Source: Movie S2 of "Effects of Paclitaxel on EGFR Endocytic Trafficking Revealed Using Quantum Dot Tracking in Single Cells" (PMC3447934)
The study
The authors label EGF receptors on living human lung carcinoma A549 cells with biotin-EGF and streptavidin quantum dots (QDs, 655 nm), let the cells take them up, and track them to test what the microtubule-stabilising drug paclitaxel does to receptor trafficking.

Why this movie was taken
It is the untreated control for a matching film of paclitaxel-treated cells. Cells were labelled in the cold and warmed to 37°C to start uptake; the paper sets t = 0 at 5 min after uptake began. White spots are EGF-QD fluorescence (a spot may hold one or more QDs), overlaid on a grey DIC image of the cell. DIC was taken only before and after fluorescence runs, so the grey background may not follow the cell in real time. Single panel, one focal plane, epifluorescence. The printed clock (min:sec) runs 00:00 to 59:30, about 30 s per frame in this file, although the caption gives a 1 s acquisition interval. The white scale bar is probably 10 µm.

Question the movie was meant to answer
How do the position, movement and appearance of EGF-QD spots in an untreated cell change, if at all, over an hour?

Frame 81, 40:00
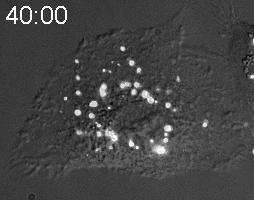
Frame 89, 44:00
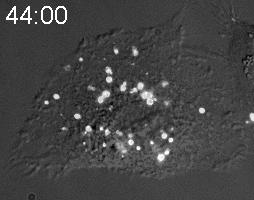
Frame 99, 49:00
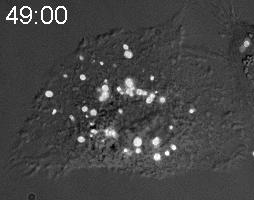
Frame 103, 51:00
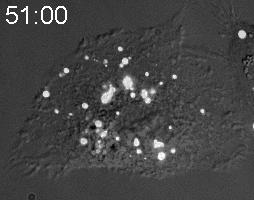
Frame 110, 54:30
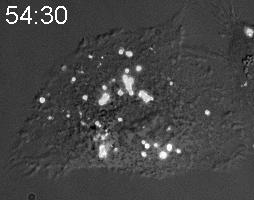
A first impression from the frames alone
Cargo spreads outward again after about 40 minutes instead of staying perinuclear. Seen: outlying endosomes are few at 14:00-18:00, then increase after 40:00, including bright multi-QD bodies near the margin. The background model of uptake followed by delivery to lysosomes predicts mainly inward retention. Inference: late kinesin-dominated dispersal, recycling, or lysosome-like positioning driven by nutrient or growth-factor signals may operate. A slow focus change could reveal previously hidden peripheral spots, but directed outward tracks argue against focus as the whole cause.

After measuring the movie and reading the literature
Perinuclear EGF cargo partly spreads outward after 40 minutes
In the one untreated cell filmed for an hour, EGF-carrying vesicles gather near the nucleus by about 35-40 minutes and then move back out slightly, a reversal the paper's own graph already shows and that random wandering could explain in large part but not completely.

What cannot be tested comes first. There is one untreated hour-long film, so this is one cell; no motor, lysosome or 3D focus control exists, and the DIC picture is frozen, so the live nucleus is not seen.

In that cell, EGF-quantum-dot vesicles collapse from a mean 13 um to about 6 um from the nuclear edge by 36-40 min, then return to 8.1 um at 56-60 min. Spots more than 12 um out rise from 5.6 per frame at 32-40 min to 13.2 at 52-60. The reversal survives changes of threshold and assumed centre. The first reader put the low point too early: it is 32-40 min. The gain is only in the upper and left cytoplasm, begins about 25-30 min, and the right side meanwhile empties. About the population's own centre the spread barely grows.

The reader's argument that directed tracks rule out other causes is weak. After 36 min, 7 of 121 track segments moved at least 4 um outward and 1 inward. Mean radial steps are near zero, boundary crossings balanced, and 31 of 43 late outlying tracks were first detected already outside.

A packed population beside the nucleus tends to relax outward. A random walk at the fastest motility measured here reproduces about 60-70% of the mean rise (7.15-7.34 against 7.71 um), the mean net displacement of the 121 segments, and the one-sidedness. It underpredicts long outward moves: 3.0 expected, 7 seen, P=0.03. At lower motility it does worse. An earlier, closer match was loosened by neighbour-side spots and is withdrawn. The same null misses the early inward collapse, so it can fail. I favour the end of inward drive plus wandering, at 0.45, with some real motor runs; the cause is inferred.

Focus is a serious rival. Figure S2 shows peripheral spots sharp at 1 um and perinuclear ones at 2 um, and its in-focus counts stop at 25 min. Steady spot number and nearly steady size speak against it, not decisively.

The paclitaxel film shows no rebound, but its vesicles never gathered, so it does not test relaxation.

The paper already plots this cell's reversal: Figure 2C falls from about 2.35 at 40 min to about 2.1 at 60, undiscussed in the text. Later EGF-QD work reports almost complete juxtanuclear concentration at 60-120 min in HeLa, and accumulation in A549, against a general rebound. EGF-driven peripheral lysosomes are known in DU145. What remains is a description of one cell.

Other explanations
1. Active outward dispersal by kinesin/Arl8 or lysosome positioning (about 0.2). FOR: 7 of 121 long outward moves against 1 inward, more than the null; a bright pair leaves the left flank at frames 79-96; most QDs colocalise with LAMP-1 by 45 min. AGAINST: no mean outward velocity; balanced crossings; no marker, no motor test.
2. Focus change revealing low peripheral spots (about 0.2). FOR: Fig. S2A shows peripheral spots sharp at z = 1 um and perinuclear ones at 2 um, depth of field <1 um, cell 4-5 um thick, so a small drop in focus would look like spreading; S2B covers only 25 min; 31 of 43 late outliers appear already outside; recording was in 30 min blocks. AGAINST: outer spot area (13.7 and 13.6 px at 40-60 min, 14.0 at 20-30, but 11.0 at 30-40) and spot count (about 52) are nearly steady; a few moves are followed continuously.
3. Nucleus or whole spot ring moving left under a frozen DIC picture (about 0.1). FOR: centroid x 157 -> 117 px; small rise about own centre. AGAINST: +1.2 to +1.9 um for five assumed centres; paper calls shape change negligible. My live-nucleus test failed.
4. Receptor recycling, other (about 0.05): late outliers include bright multi-QD bodies; display scaling cannot move spots.

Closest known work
Nearest: PMC3447934 (opened), same cell, Fig. 2C already plots the late fall. What is left as new is only the description: which sectors, few long outward runs, and comparison with a random walk.
PMC5546484 (passages read): EGF-QD, almost all endosomes juxtanuclear at 60-120 min in HeLa, juxtanuclear accumulation in A549; no late return in those passages, which speaks against a general rebound.
PMC5628462 (passages read): EGF sends LAMP-1 lysosomes peripheral in DU145 via p38 and NHE; other cell type, fixed, lysosome marker and not cargo.
PMC7889693 (passages read): EGF cohort transport inward with mixed anterograde and retrograde movement, early minutes in what I read.
PMC9452499, PMC3240744 (search openings only): bidirectional lysosome transport, Arl8/SKIP/kinesin-1.

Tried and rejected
First random-walk match (7.61 um) replaced by the stricter run that excludes the neighbour cell and averages 8 start frames; an earlier run gave 7.18 against 7.45 um. One-sidedness as evidence for active transport: rejected, the null keeps it. Four thresholds tested, but 12 and 18 coincide because detection was cut at 18. Hole-tracking to follow the live nucleus failed late. Provenance by back-tracking inconclusive: 30 s sampling breaks tracks. Binomial test on 7:1 (0.07) is inappropriate near a wall and replaced by the matched null.

